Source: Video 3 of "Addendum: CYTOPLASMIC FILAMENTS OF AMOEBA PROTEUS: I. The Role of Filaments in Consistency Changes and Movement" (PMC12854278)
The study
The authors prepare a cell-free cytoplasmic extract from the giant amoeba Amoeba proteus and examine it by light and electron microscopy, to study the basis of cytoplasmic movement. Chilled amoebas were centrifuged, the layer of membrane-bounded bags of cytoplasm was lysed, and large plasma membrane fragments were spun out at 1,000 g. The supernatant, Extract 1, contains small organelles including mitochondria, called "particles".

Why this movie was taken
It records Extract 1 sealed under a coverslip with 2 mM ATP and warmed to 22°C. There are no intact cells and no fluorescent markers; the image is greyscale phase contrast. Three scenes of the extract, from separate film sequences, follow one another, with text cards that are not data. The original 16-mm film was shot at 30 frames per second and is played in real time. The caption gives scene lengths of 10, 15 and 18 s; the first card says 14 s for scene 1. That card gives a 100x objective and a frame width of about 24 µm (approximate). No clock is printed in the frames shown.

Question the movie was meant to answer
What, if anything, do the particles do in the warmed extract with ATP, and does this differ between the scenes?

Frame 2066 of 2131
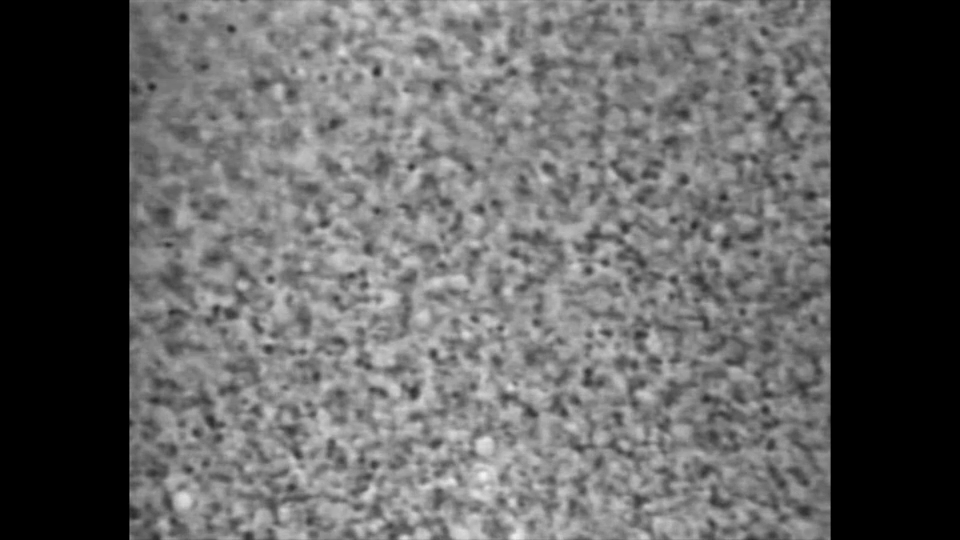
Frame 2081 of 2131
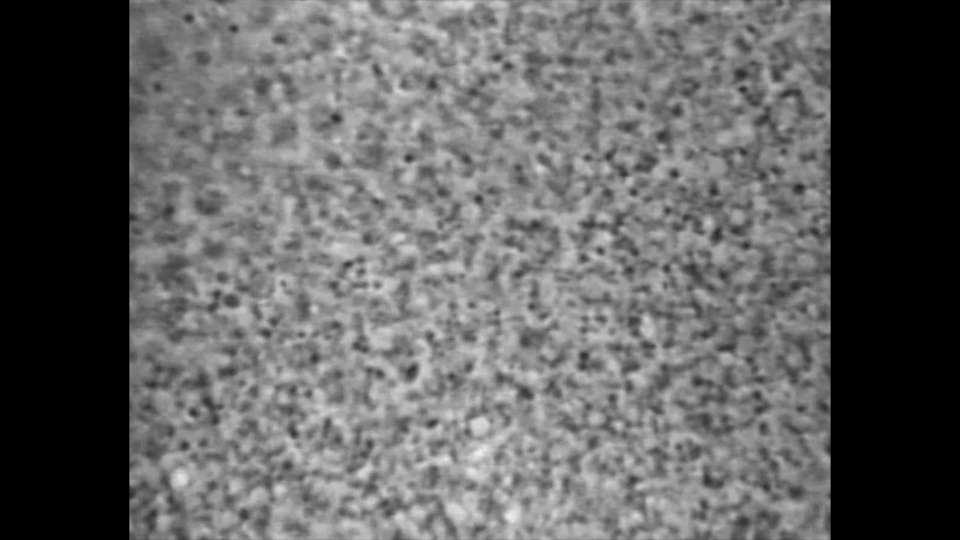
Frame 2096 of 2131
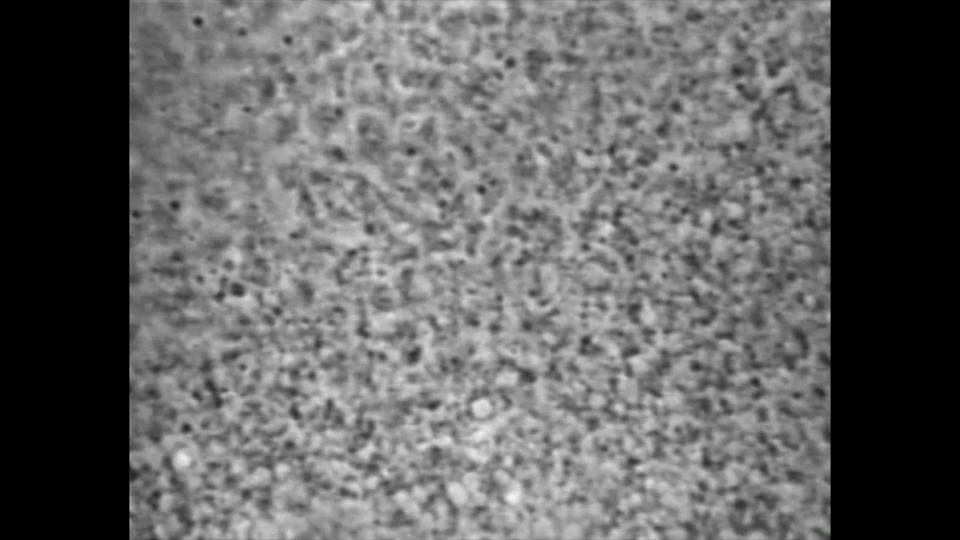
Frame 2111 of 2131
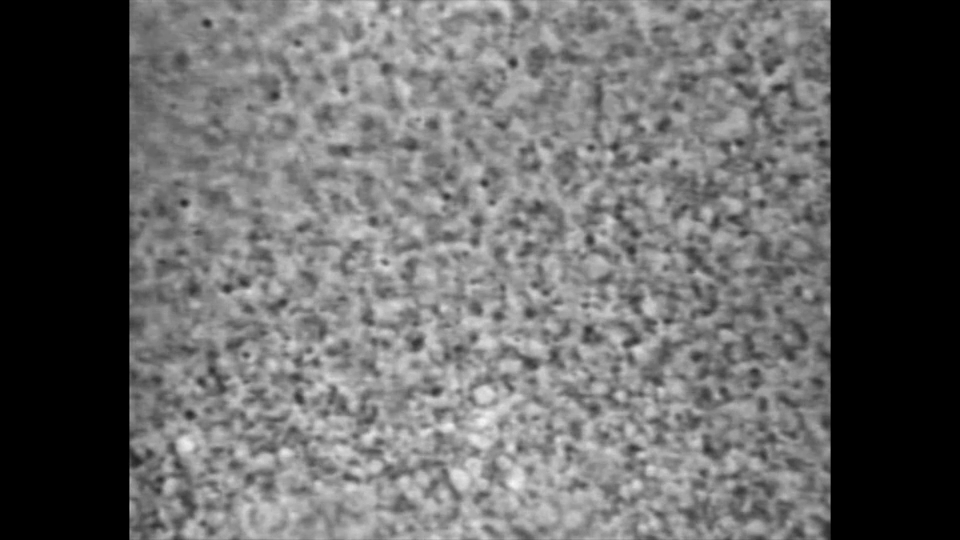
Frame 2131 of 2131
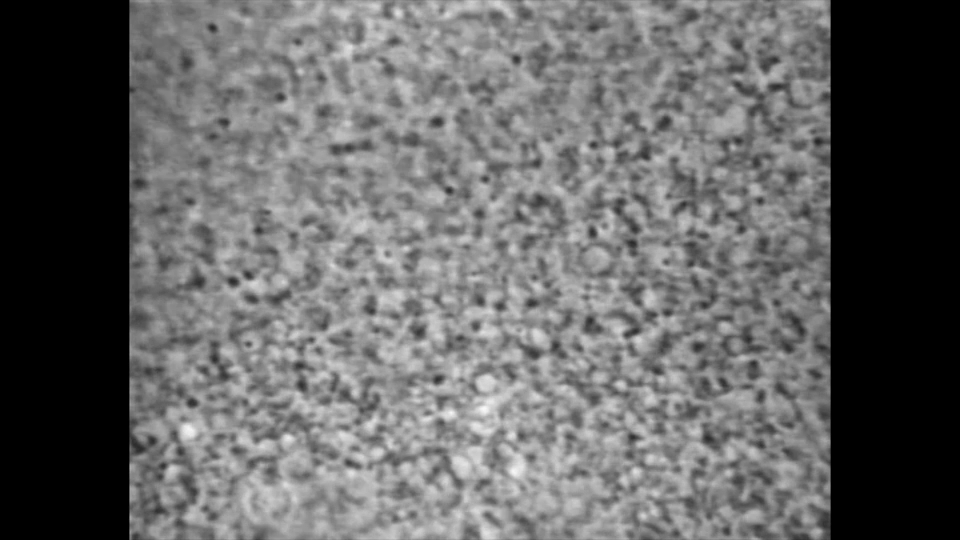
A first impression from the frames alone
The point of convergence comes into view on the sparse side, not in the densest part. Organelles in the sparse corner first lag, then move slightly back toward the advancing mass and sideways toward denser material, while the deep mass still advances. Deep travel falls about threefold (near 2 to about 0.65 µm/s), yet lengthwise shortening falls only from about 10% to about 6% per second. Both fit a no-motion point moving into the field. It lies near the sparse border, whereas collapse onto a dense focus would put it in the densest region. Inference: the sparse material may be anchored, perhaps to glass, or be pulled by the same mesh, with the dense part having contracted earlier. A simple push from behind does not explain both ends approaching.

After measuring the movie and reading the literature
Amoeba extract shrinks throughout; its still point is arbitrary
In the last three seconds of this one film scene the amoeba extract in view shrinks throughout at a nearly even rate, and the spot that looks motionless comes into view as the overall travel slows, so it does not mark a special centre at the thin edge.

Anchoring to glass and the source of the overall travel could not be tested here: one event, one field, no glass-fixed mark. A test of whether crowded material slows first went against that idea.

In the last three seconds of scene 3 organelles advance as a crowded field. The first reader saw the sparse corner lag and turn back, and placed the point of convergence at the sparse border. Patch tracking confirms the contraction. Deep speed falls from about 2 to 0.7 µm/s, beginning near frame 2033, while lengthwise shortening falls from about 10% to 6% per second. Both axes shorten in 24 of 24 frame pairs. The method recovers a synthetic contraction, and the cold extract shows none. A uniform drift cannot create it.

The location claim fails. Corner material moves sideways at about 0.33 µm/s, but its backward motion averages 0.016±0.02, and only 3 of 5 tracked particles move back. The fitted still point is at upper right, 17 µm from the corner, and a reference shift of 0.25 µm/s, a size of motion seen earlier in the scene, moves it across much of the field.

What is seen is a gel shortening throughout while its travel slows. Three patches of material followed from the start lost 30-32% of their area at similar rates, including the lower one. In such a field the still point is set by outside pulls and friction, not by a special place. That account is about 0.75 likely for this event. Translation fell to 0.34 and convergence to 0.52 of early values, but the intervals overlap.

One hint remains. Late on, the bottom of the image shortens at 0.050/s against 0.071-0.093 above, in 6 of 6 pairs. By then that band holds newly arrived material; followed material shows no such order. Earlier contraction of the dense part is therefore possible only for what entered late, and my density counter is too weak to help. Video 4's ring, moving as a plug, is a different structure and not a repeat.

The addendum says that contraction concentrates particles but measures no velocities; its two figures are portraits and a film reel. The 1970 text was unavailable. Even, density-independent contraction with a centre set by drag or attachment is known in frog extract. This is a familiar behaviour measured in an old amoeba film, scored low. The actomyosin motor is inferred, not seen.

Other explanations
1. True centre at the sparse border. For: lengthwise motion is zero along the top; 3 of 5 corner tracks move back. Against: 2 of 5 do not; the two-dimensional zero is 17 µm away. 0.05.
2. Sparse material anchored to glass. For: low speeds near the top. Against: the corner slides 0.33 µm/s. Weak or sliding attachment is untested. 0.12.
3. Dense focus. Against: late convergence lowest at the bottom; convergence-density rank correlation about 0 late. For: it was +0.47 early. Inside the field 0.07; outside the field not excluded.
4. Dense part contracted earlier and is now limited by density. For: late bottom rate 0.050/s in 6 of 6 pairs; Video 4 ring moves as a plug. Against: followed material patches slow alike, lower patch late/early 0.61 against 0.52 upper, intervals overlapping and order reversed. 0.25, possible only for material that entered late.
5. Push from behind alone. For: the mass advances and could compress what is ahead. Against: both axes shorten in 24 of 24 pairs. May contribute to translation. 0.1.
6. Stage drift or jitter. Cannot create a gradient; cold control has none. As cause of convergence 0.02; as cause of the small backward sign about 0.5.
Rivals overlap; values do not sum to 1.

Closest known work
NEAREST: PMC7173961 (passages read). Xenopus extract actomyosin contracts at a homogeneous, density-independent rate, with speed rising linearly from the contraction centre; drag or transient boundary attachment sets the centre's place. Same: nearly even convergence, centre not fixed by local contraction. Differs: steady state in droplets with turnover; here a decaying anisotropic contraction in amoeba extract. What is left as new is only that measurement in this material.
PMC6018151 (passages read): actomyosin sheets, velocity linear from edge to centre, edge densifies and saturates first. The linear field matches; first saturation is not shown here.
PMC4764591 (passages read): microtubule networks in extract contract to constant final density; a final density is not tested here.
PMC5007339 (passages read): telescopic contraction, boundary speed grows with size; purified, light-activated.
PMC5067607 (passages read): boundary force balance sets the shape and dynamics; boundaries are unseen here.
PMC3734023 (passages read): contraction and shear banding in amoeba extract; no still-point analysis in passages read.

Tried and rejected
My first reading, that dense material slows first: it used fixed image bands, through which material moves. Following material removed the difference, so I withdraw it as a claim.
Dark-spot density: the counter rises only 11-13% under a known 30% one-axis compression, so near-flat counts neither prove nor deny compaction.
Convergence against density: +0.47 early, about 0 late, unstable.
Fixed-mark search: none; an earlier static-pixel test flagged pixels that I did not resolve, probably slow particles.
Onset of scene 3 and fast parts of scene 2 matched poorly and were not interpreted.

